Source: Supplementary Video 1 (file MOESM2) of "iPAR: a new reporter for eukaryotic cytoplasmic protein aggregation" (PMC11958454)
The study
The authors build an inducible reporter of cytoplasmic protein aggregation in budding yeast (Saccharomyces cerevisiae). A misfolded carboxypeptidase Y that stays in the cytoplasm (ΔssCPY*) is fused to a monomeric fluorescent protein and expressed from the copper-inducible CUP1 promoter.

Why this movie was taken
It is part of the time-lapse work on dividing cells carrying two labels. Live cells express ΔssCPY*-mEGFP (green) after 2 h of copper sulphate, including 1 h of heat shock at 37°C. Magenta is most likely FM4-64, a dye marking the vacuole; a companion movie uses a nuclear marker (Nrd1-mCherry). Grey is brightfield. Single merged panel, confocal. The methods state 3 µm thick sections every 10 min over 90 min, but this file has 40 frames, so its frame interval is uncertain. No clock or scale bar is printed.

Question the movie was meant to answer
How are the green aggregates and the labelled compartment distributed between mother cell and bud as the cell divides?

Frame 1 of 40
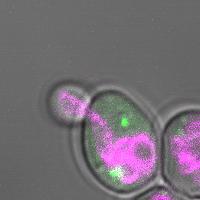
This budding yeast mother cell is passing part of a labelled organelle, most likely its FM4-64-stained vacuole, into its bud while both bright ΔssCPY* aggregates remain on the mother's side. ΔssCPY* carries a mutation that keeps it from folding, and without the signal for ER entry it stays in the cytosol, where it is normally degraded by the proteasome [PMC3868723]. Heat shock adds to the folding load, and chaperones such as Hsp104 normally help collect or dissolve the resulting aggregates. In other work, the motor Myo2 with its adaptor Vac17 pulls vacuole along actin cables into the bud [PMC11586526], while aggregates tend to stay in the mother; whether slow diffusion through a narrow neck is enough, or attachment to actin and organelles is needed, is disputed [PMC4117435]. The experiment asks whether aggregates travel with the inherited organelle or stay behind.

The large, lobed compartment sends a tapering extension through the neck and already occupies much of the bud, as expected of a vacuolar segregation structure; its round, weakly stained patch may be a lumen. One compact aggregate lies in the cytoplasm away from the main vacuole mass. The other touches or overlaps the vacuole near the pole away from the bud, though a thick optical section cannot prove attachment. A diffuse reporter haze shows that some ΔssCPY* remains dispersed, probably soluble or in small assemblies. The bud, which lies out of focus, holds no obvious aggregate.

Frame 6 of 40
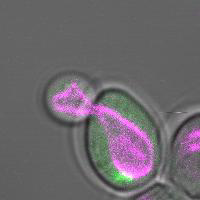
The mother is still sharing its vacuole with a bud that has grown about a fifth wider, while its most persistent aggregate stays at the far end of the vacuole. The lobed compartment has become one pear-shaped body tapering through the neck into an angular bud vacuole. Its bright rim and dimmer interior fit FM4-64 in vacuolar membrane, strengthening that identification. Fusion of lobes and Myo2 pulling could both produce this shape, though a focus shift may exaggerate the change.

The mother holds more ΔssCPY* aggregates than the first frame showed. At frame 4 a second spot appears on the bud side of her main vacuole mass, near the flank, beside the one already there, while the distal deposit resolves into two spots; at least three bodies are therefore present. By frame 5 only one spot remains on the bud side, close to the end of the vacuolar stalk, and by frame 6 none is visible there. They may have left the optical section, joined the distal deposit or dissolved. The distal deposit becomes one patch flattened along the vacuole membrane, and keeping this contact while the vacuole reshapes suggests tethering, which would hold it away from the neck. The bud shows only faint, diffuse reporter and no distinct aggregate, so transfer is not seen.

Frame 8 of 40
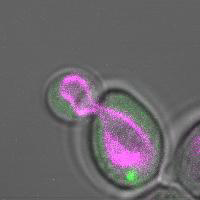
The mother and bud still share vacuole through the neck, while the mother keeps its ΔssCPY* deposit at the pole away from the bud. The bud's vacuole changes from angular to rounded, then to an elongated, partly pinched form, so the inherited membrane is still being remodelled. In the mother, small ring-like lobes appear beside the main vacuole, then give way to a dense FM4-64 mass. This weakens the earlier idea that the lobes had fused into one body: they may have been clustered at another depth, or fission and fusion may be alternating. The bud's changed brightfield edge suggests that focus shifted too.

The deposit goes from a flattened patch to a compact spot, slightly apart from the densest vacuolar membrane. It may be condensing or turning in view; firm tethering is now less certain, though it remains near the vacuole. The aggregates seen earlier on the bud side of the vacuole do not reappear. The bud, now in sharper focus, carries diffuse reporter about as bright as the mother's but no distinct spot, so dispersed ΔssCPY* is clearly present in the bud and its earlier faintness was largely a matter of depth.

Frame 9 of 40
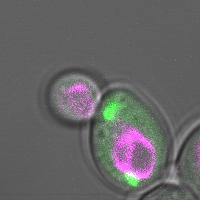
The mother still holds ΔssCPY* aggregates at both ends of her cytoplasm, including one close to the bud neck, so what disappeared from her bud side was most likely out of the optical section rather than dissolved or merged with the distal deposit, as I had allowed. The reporter reappears on her side of the neck, near where it was lost, as a bright body with a tapered edge, more than twice the size of either spot seen there at frame 4. It could be those two aggregates lying together. New assembly is possible, but such abrupt growth is less likely. Being near the neck has not carried it into the bud, which shows only faint, blurred reporter.

The distal deposit again overlaps the FM4-64 rim, supporting a lasting association with the vacuole, though not proving a tether. The mother's vacuole now appears as two joined lobes, and its stalk into the bud is no longer visible. The segregation structure could have separated, but the bud's brightfield edge and blurred vacuole indicate a different focal depth, so completed vacuole inheritance cannot be claimed.

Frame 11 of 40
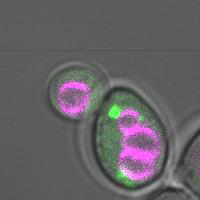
The bud now holds a distinct vacuole of its own, with an FM4-64 rim around an unstained lumen, while both main ΔssCPY* aggregates remain in the mother. No stained stalk crosses the neck, as expected if the segregation structure has resolved, although a link outside this optical section is still possible. The bud's cytoplasm again shows clear diffuse reporter, approaching the mother's in strength, but no bright aggregate, so dispersed ΔssCPY* is present where the large deposits are not.

The mother's vacuole appears as a chain of three lobes. The dense bands between them are probably two membranes pressed together, as in docked vacuoles; fission or a new focal plane could explain the extra lobe. The aggregate near the neck dims, then returns as a compact spot touching the smallest lobe, so its brightness probably follows depth rather than dissolution and regrowth. A third, much fainter reporter spot lies across that lobe, possibly another aggregate mostly out of the section. The distal deposit is dimmer and more spread out but still borders the vacuole, which keeps tethering plausible.

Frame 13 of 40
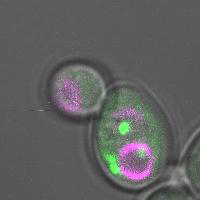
The mother's more mobile ΔssCPY* aggregate moves away from the neck into her interior, so proximity to the bud has again not led to transfer. It stays compact and bright as it shifts from beside the smallest vacuolar lobe to between that lobe, now faint, and the main vacuole. Diffusion or being carried along by the rearranging vacuole could explain this; the path gives no sign of bud-directed transport.

The mother's three-lobed chain becomes first an overlapping pair, then one rounded FM4-64 rim. Fusion of docked lobes would do this, but the changed brightfield edges and dimmer, patchy bud vacuole point to a focus shift, so lobes may lie out of section. The distal deposit stretches along the vacuole's flank, keeping its neighbourhood through this remodelling, which favours a loose association over a fixed contact point. A small, weak reporter spot now overlaps the main vacuole, probably above or below it rather than in the lumen. The bud still has only diffuse reporter.

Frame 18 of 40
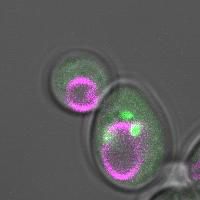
The mother's vacuole lobes have probably fused into one large vacuole, while every visible ΔssCPY* aggregate remains in her cytoplasm. Several separate lobes give way to two pressed together, then to a single FM4-64 rim that encloses about as much area as both lobes together and persists to the current frame. That sequence fits docking and fusion, which in yeast uses the Rab Ypt7, the HOPS complex and SNAREs. The separate lobes that reappeared first show that the single rim at frame 13 was a focus effect rather than completed fusion.

The aggregates rearrange around this vacuole. At frame 15 the mobile aggregate lies on the vacuole's neck-facing shoulder with a paler spot beside it on the rim, while the distal deposit still sits on the far flank: three bodies in one section. The distal deposit then disappears from that flank and only the shoulder spot is seen, before three appear again: one on the neck-facing side, a bright one on the shoulder and a weaker one on the opposite shoulder. Because three were already present, the weak one need not be the distal deposit carried along, but either way a fixed site at the far pole looks unlikely. The bud's vacuole is a clear, separate ring near the neck, and its cytoplasm holds only diffuse reporter: vacuole has been inherited without visible aggregates.

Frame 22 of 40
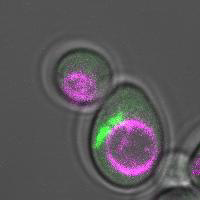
The mother's ΔssCPY* aggregates are gathering along one side of her vacuole, and none has entered the bud. The spots scattered around the vacuole first appear as a group on its neck-facing surface. They then lie along the adjacent flank, ending as two elongated pieces, almost end to end, in the narrow cytoplasm between vacuole and cell cortex. They may be coalescing, but a boundary is still visible, so they could simply be crowded together or overlapping in depth.

The vacuole stays a single large FM4-64 rim, which strengthens the case for fusion. It looks indented beside the aggregates, then rounds up almost against the opposite cortex. It thus ends up away from the deposits, so it is not pushing them along this flank; it may instead be giving way to them or leaving room into which they drift. The last step coincides with an abrupt focus change, so part of this reshaping may be a different depth. The deposits' elongation suggests deformable clusters. Perivacuolar deposits (IPOD) are known in yeast, and ΔssCPY* has been found both there and next to the nucleus [PMC5331209], but contact here does not prove tethering.

The bud's vacuole now looks filled, probably because the section grazes its membrane; its cytoplasm still shows only diffuse reporter.

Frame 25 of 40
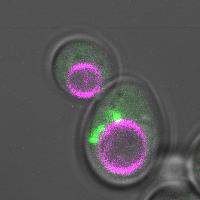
The mother keeps her two ΔssCPY* deposits as separate bodies beside her vacuole, so the coalescence I considered at frame 22 has not happened. A gap opens between them, narrows, then is clear again: they are neighbours that shift slightly without merging. The flank deposit stays compact and bright in the narrow cytoplasm between vacuole and cortex, where confinement probably limits its movement. The neck-facing one is fuzzier; it dims and brightens while overlapping or bordering the FM4-64 rim, probably by moving in depth. This repeated contact suggests association with the vacuole surface, but crowding by such a large vacuole could also produce it.

The mother's vacuole remains a single rim, consistent with completed fusion. The bud's vacuole resolves again into a closed ring around a dim lumen, supporting a grazing section as the cause of its filled look. It lies on the mother-facing side of the bud with no visible stalk, while the bud's cytoplasm still contains only diffuse reporter.

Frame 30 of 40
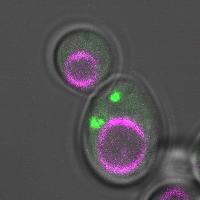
The mother's neck-facing ΔssCPY* deposit is coming apart, and one piece moves off the vacuole toward the bud side without entering the bud. The deposit looks paired, then compact, then elongated, before clearly resolving into two spots. The outer one ends as a compact, bright body in open cytoplasm, well clear of the FM4-64 rim. The "two deposits" of frame 25 were therefore probably clusters of at least three smaller units, crowded together rather than fused.

The inner spot is no longer separate. The flank deposit changes from a rod to a two-lobed clump at the same time, but it loses signal instead of gaining it, and the total visible reporter falls by nearly half. The inner spot and part of the flank deposit have therefore more likely left the section than merged. Such rapid regrouping fits diffusion and cytoplasmic stirring better than firm tethering, so vacuole contact seems reversible, at least for the departing unit.

Both vacuoles remain single rims. A continuous boundary seems to separate mother and bud, so cytokinesis may be finished, although this section cannot prove closure and the boundary is not new to this frame. If so, the neck is no longer a route for aggregates, and the bud still shows only diffuse reporter.

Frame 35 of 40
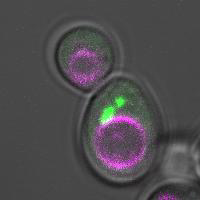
The mother's ΔssCPY* deposits are regrouping on the neck-facing shoulder of her vacuole, so the separation at frame 30 was a temporary excursion rather than the start of dispersal. The outer aggregate moves back from open cytoplasm, quickly at first, then stays almost touching the larger deposit. That deposit abruptly becomes bulky, probably because the missing inner unit rejoined it or came back into the section, then lengthens along the vacuole and shifts from the flank onto the shoulder. Their narrow junction could be early coalescence or blur between close neighbours, and earlier contacts came apart.

The larger deposit repeatedly overlaps the FM4-64 rim as it slides, which suggests a loose, mobile association with the vacuole surface. Small FM4-64 spots appear briefly within the vacuole's outline, possibly membrane folds or internal vesicles; none carries visible reporter, so aggregate uptake is not seen. The bud's vacuole blurs, probably from focus, and its cytoplasm still shows only diffuse reporter.

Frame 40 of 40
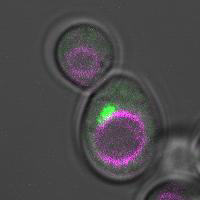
The mother ends the movie with her visible ΔssCPY* gathered into one deposit on the neck-facing shoulder of her vacuole, which suggests that smaller units are coalescing. The outer aggregate first stands apart, dimmer, then is replaced by a tapered extension of the larger deposit. The joined body bends along the FM4-64 rim as a rod with a small knob at one end, holding about as much reporter signal as the two bodies did together at frame 35, as joining would predict. It then shortens into a bright clump with a weak tail and loses roughly a quarter of that signal, so part of it has probably turned or moved out of the section. Deformable units that stick on contact would behave this way, but tight packing or overlap in depth could look the same.

FM4-64 spots inside the vacuole's outline come and go without reporter, so aggregate uptake is still not seen. The bud keeps its own vacuole and only diffuse reporter. Across this movie, vacuole is inherited while the visible aggregates stay with the mother, probably because they are bulky, loosely held near her vacuole and, later, cut off by neck closure.

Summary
Heat-stressed yeast mothers gather misfolded cytosolic ΔssCPY* into deposits while division shares organelles with the bud. The frame interval is uncertain, so times are frame numbers. At frame 1 the mother's vacuole (probably FM4-64-labelled) extends through the neck into a bud already more than half her width, while two aggregates are visible in the mother; by frame 4 at least three bodies are. An aggregate lies near the neck at frame 9 but does not cross. By frame 11 the bud has a distinct vacuole with no visible stalk. Around frames 14–17 the mother's vacuole lobes give way to one large rim, probably by fusion. The bud grows by about a third in diameter up to frames 12–14, then changes little, and by frame 30 a continuous boundary suggests, without proving, cytokinesis. Meanwhile the mother's deposits rearrange around her vacuole: three spots at frames 15 and 18, two neighbours at frame 25, a temporary excursion at frame 30 and one clump at frame 40. Bulkiness, the narrow neck and loose vacuole association probably retain them; Myo2–Vac17 transport, known from other work [PMC11586526], probably delivers the vacuole.

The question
The vacuole is shared between mother and bud, while every visible aggregate stays with the mother. Frame 1 shows vacuole entering the bud, and frames 18, 25 and 40 show a separate bud vacuole with only diffuse reporter around it. Frame 9 is telling because an aggregate sits beside the neck yet does not enter. Aggregates left the optical section at times, so this movie alone could miss a small or out-of-focus deposit in the bud. A companion rotating 3D view (Supplementary Material 6) shows what looks like the same pair near the end, with the same layout and vacuole proportions: one large deposit caps the neck-facing side of the mother's vacuole, and the bud holds only diffuse reporter. If it is the same pair, a large hidden deposit in the bud is unlikely. The answer is clear for this one division, but one division gives neither a frequency nor the cause: whether passive diffusion suffices to retain aggregates is disputed [PMC4117435].

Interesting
First, aggregates meet, part and regroup (frames 22–40), ending as one clump. They may be sticky, deformable clusters that coalesce slowly. The rod at frame 38 holds about as much signal as the two bodies at frame 35, but visible signal also falls when parts leave the section, as at frames 30 and 40. Confidence is moderate for regrouping and low for true fusion. Fast three-dimensional imaging and photobleaching half a clump would test this, with an hsp104 mutant probing chaperone involvement.

Second, the deposits shift from opposite sides of the mother to the neck-facing shoulder of her vacuole as its lobes become one rim. A mobile association with the vacuole surface could make remodelling bring them together, but crowding by a large vacuole could too. The nucleus is unlabelled here and is another candidate partner: in the companion movie with what is probably the nuclear marker, a bright aggregate sits against the nucleus on the mother's side while the nucleus spans the neck, and ΔssCPY* is known at both juxtanuclear and perivacuolar sites [PMC5331209]. Confidence is low to moderate. Labelling nucleus and vacuole together, and tracking deposits in fusion-defective ypt7 cells, whose vacuoles are fragmented, would help.

Third, the bud contains diffuse reporter but forms no visible deposit. When the bud is sharpest (frames 8 and 19) its haze is about as bright as the mother's, so simple dilution is not an obvious explanation; the bud may lack seeds, clear misfolded protein efficiently or have escaped the heat shock that started the mother's aggregates. The absence is fairly certain in these sections; the cause is unknown. Measuring concentration in whole-cell stacks and giving daughters a second heat shock would separate these possibilities.

